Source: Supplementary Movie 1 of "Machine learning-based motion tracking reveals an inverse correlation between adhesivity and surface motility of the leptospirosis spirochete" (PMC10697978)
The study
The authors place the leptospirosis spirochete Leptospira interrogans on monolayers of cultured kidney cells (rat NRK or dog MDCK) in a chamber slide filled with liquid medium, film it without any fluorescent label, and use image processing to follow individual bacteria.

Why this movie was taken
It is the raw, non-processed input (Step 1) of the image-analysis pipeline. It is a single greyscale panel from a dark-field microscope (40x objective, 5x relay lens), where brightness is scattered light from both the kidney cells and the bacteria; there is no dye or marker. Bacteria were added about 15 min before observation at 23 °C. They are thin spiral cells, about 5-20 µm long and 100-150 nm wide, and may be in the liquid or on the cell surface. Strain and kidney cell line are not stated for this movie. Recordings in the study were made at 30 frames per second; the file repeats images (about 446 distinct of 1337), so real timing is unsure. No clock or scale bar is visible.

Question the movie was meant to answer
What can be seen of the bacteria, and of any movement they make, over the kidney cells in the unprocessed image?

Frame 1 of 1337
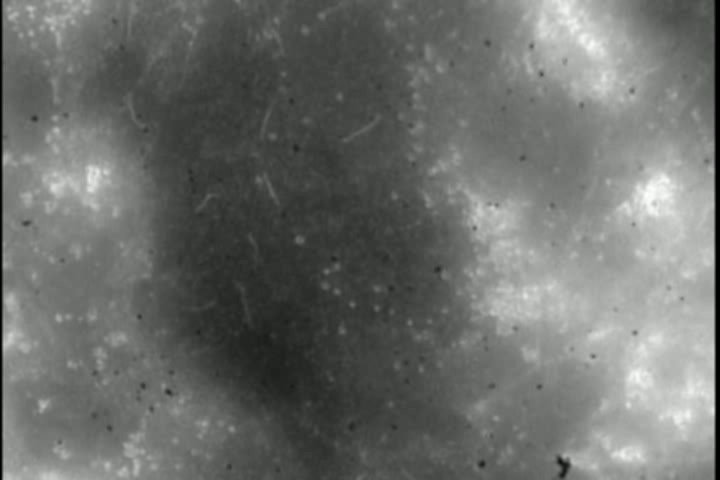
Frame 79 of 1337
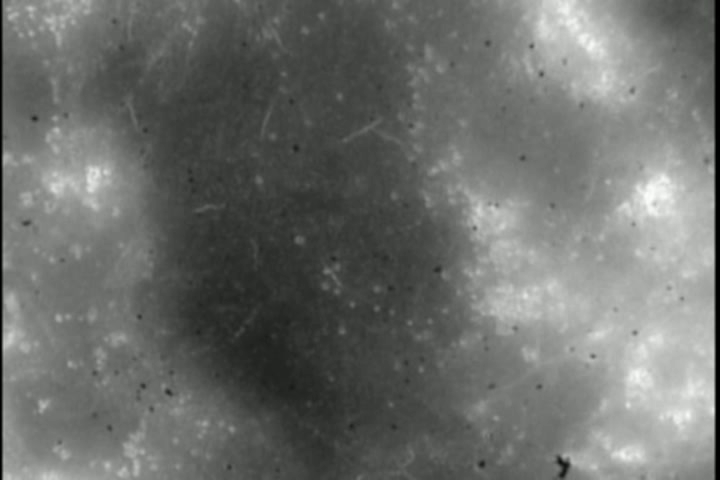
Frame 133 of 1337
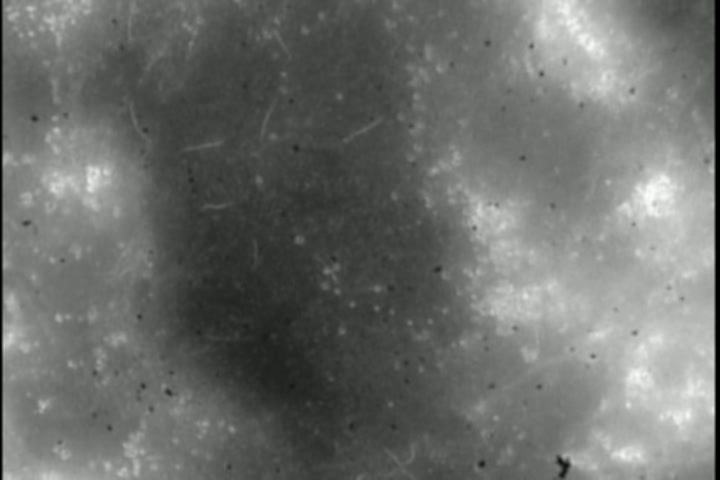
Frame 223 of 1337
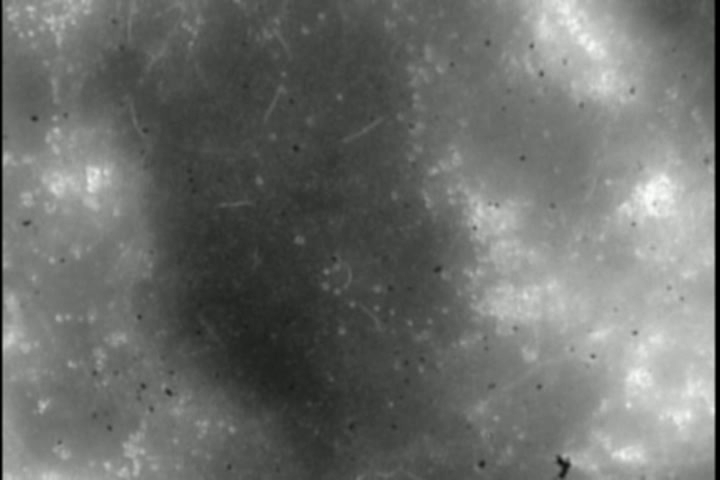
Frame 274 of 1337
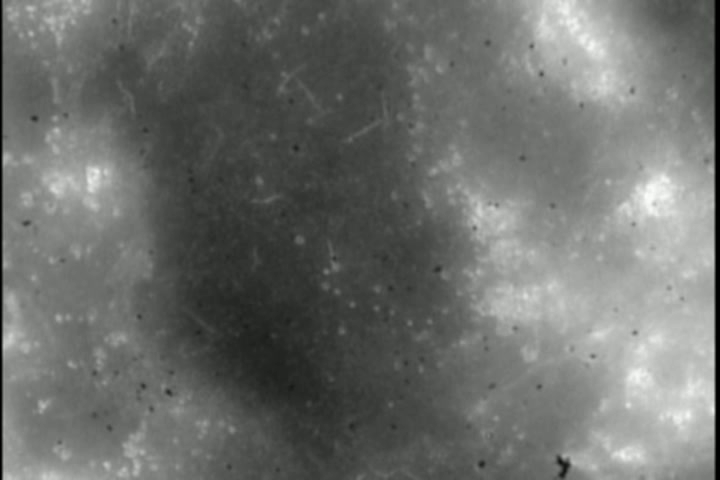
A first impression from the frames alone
A short filament never leaves its spot and later looks forked: attached leptospire, gyrating hook or kidney-cell cilium?. The notes do not follow this object. It stays at nearly the same place from first to last frame while leptospires move around it. It is clearly shorter than most rods, changes curvature early on, and repeatedly looks like a small Y from about 687 to 1132. One reading is a firmly attached leptospire whose bent free end gyrates faster than the image can follow, so both sides of the cone appear. Another is that it belongs to the host: cultured kidney epithelial cells such as MDCK are known to grow a single primary cilium, a thin filament anchored at one end that flexes but does not travel. If so, label-free tracking could count a cilium as an adhered bacterium. Compression or an underlying granule could also make the fork.

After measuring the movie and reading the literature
Trapped filament slides to and fro, probably leptospire
One short filament that seemed fixed for the whole movie, and might have been a host-cell hair, in fact shifts lengthwise to and fro by a few micrometres, so it is most likely a leptospire held in place on or in a kidney cell, although no stain or bacteria-free film confirms this.

What cannot be tested comes first. There is no stain, no film without bacteria and no independent field, so the identity of this single object is inferred.

The first reader saw a short filament that stays in one spot, changes curvature and later looks forked. It is there from first to last frame. Still frames hid that it moves all the time. A kymograph shows its upper end rising and falling by up to a few micrometres. The lower end follows: the tips correlate at 0.85, and at 0.72 with slow trends removed, against a null maximum of 0.27. From frame 600 to 980 the lower tip hardly moves at the chosen threshold, but a faint tail beyond it brightens as the top drops (r=0.84). That tail test fails in frames 1-220. The visible length also changes strongly with tip position (r=-0.95), so this is not clean rigid sliding; the lower part may fade from view, or an end may bend or tilt.

Shared movement of both ends is not expected of a cilium rooted at one end, so the host reading is unlikely. Of four other rods, two clearly shuttle along their axes. The simplest account is a live leptospire held on, under or in a kidney cell.

The fork is mostly a stationary bright patch beside the path, visible with the filament high or low. A gyrating end is not needed for it, though one may contribute to the changing length.

The upper tip makes more large steps up than down (35 and 15), and the brightness centroid agrees (23 and 6). But counts at 2 px are nearly equal, the skew interval includes zero at threshold 7, the lower tip shows no skew after frame 600, and a second centroid method gives nearly equal counts. The asymmetry is therefore suggestive, in one object only. None of five windows on the four other rods showed it, but that measurement was noisy even on a near-still rod. An elastic hold is untested, and step speeds look ordinary for this field.

The source paper reports confined crawling and models adhesins as springs. A reviewer circled a confined neighbour in this movie and suggested it lay under or inside a host cell. The nearest opened study describes adhered and frequently reversing leptospires on kidney cells; a tethered Borrelia crossing a platelet is also in print. What remains new is one cell followed by both ends. Whether the tracker is misled is unresolved.

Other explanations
1. Primary cilium, about 8%. For: one place, short, suitable host, visible length changes. Against: a root at one end should not give shared shift of both ends and a tail appearing beyond the lower end. A root hidden mid-filament is not excluded.
2. Attached leptospire whose bent end gyrates or tilts, as the main cause, about 20%. For: length changes with tip position (r=-0.95), upper tip moves about twice as far as lower; leptospiral ends gyrate. Against: coordinated far-end shift; fork patch fixed in space. May well add to the sliding.
3. Inside or beneath the host cell rather than on it: location variant, undetermined, about 40%. Reviewer 3 raised it for a neighbour; no depth data.
4. Compression or threshold artefact: under 5% for the movement, about 35% for the step asymmetry, since the asymmetry depends on threshold and step size.
5. Host filament or debris shaken by bacteria or flow: under 5%; neighbouring granules stay still.
The percentages for 2 and 3 overlap with the leptospire reading.

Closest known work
Nearest opened: PMC7419657 (opened by passages), GFP leptospires on kidney cells; some stay adhered, others often reverse crawling direction. Same behaviour class and host setting. What is left as new is small: one label-free cell followed by both ends at one spot.
PMC10697978 (opened, source): confined crawling and spring model; pooled tracks only.
PMC7434897 (opened by passages): Leptospira with one end in agar reverses often; gel edge, mainly saprophytes.
PMC8837006 (opened by passages): review of hook and spiral ends and back-and-forth motion.
PMC2237901 (opened by passages): Borrelia tethered to a platelet crosses back and forth along its length; different spirochete, full-length crossings.
PMC7921401 (opened by passages): Borrelia adhesin bonds and wriggling or lunging; a mechanism lead only.
PMC9310662 (search abstract only): leptospires enter and exit macrophages.

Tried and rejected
Cilium: unlikely, not excluded. Fork as an alternating bent end: not supported. Rigid sliding of constant visible length: not supported (length versus tip r=-0.95). Regular oscillation: weak autocorrelation (0.22-0.27). Compression origin: no phase lock. Jerks unique to this object: cannot be claimed; the comparison method is noisy. Jerks shared by both ends throughout: not supported (lower tip after frame 600, skew 0.15, CI -0.87 to 1.13). Granule top-edge control: unusable. Jump-triggered image average: too blurred. Recoil faster than normal motility: rejected; other rods move roughly 7.5-11 px per distinct image (rough), so about 10 distinct images/s fits the paper's speeds better than 30, and timing is given in images. Tracker miscounting a cilium: not testable here.

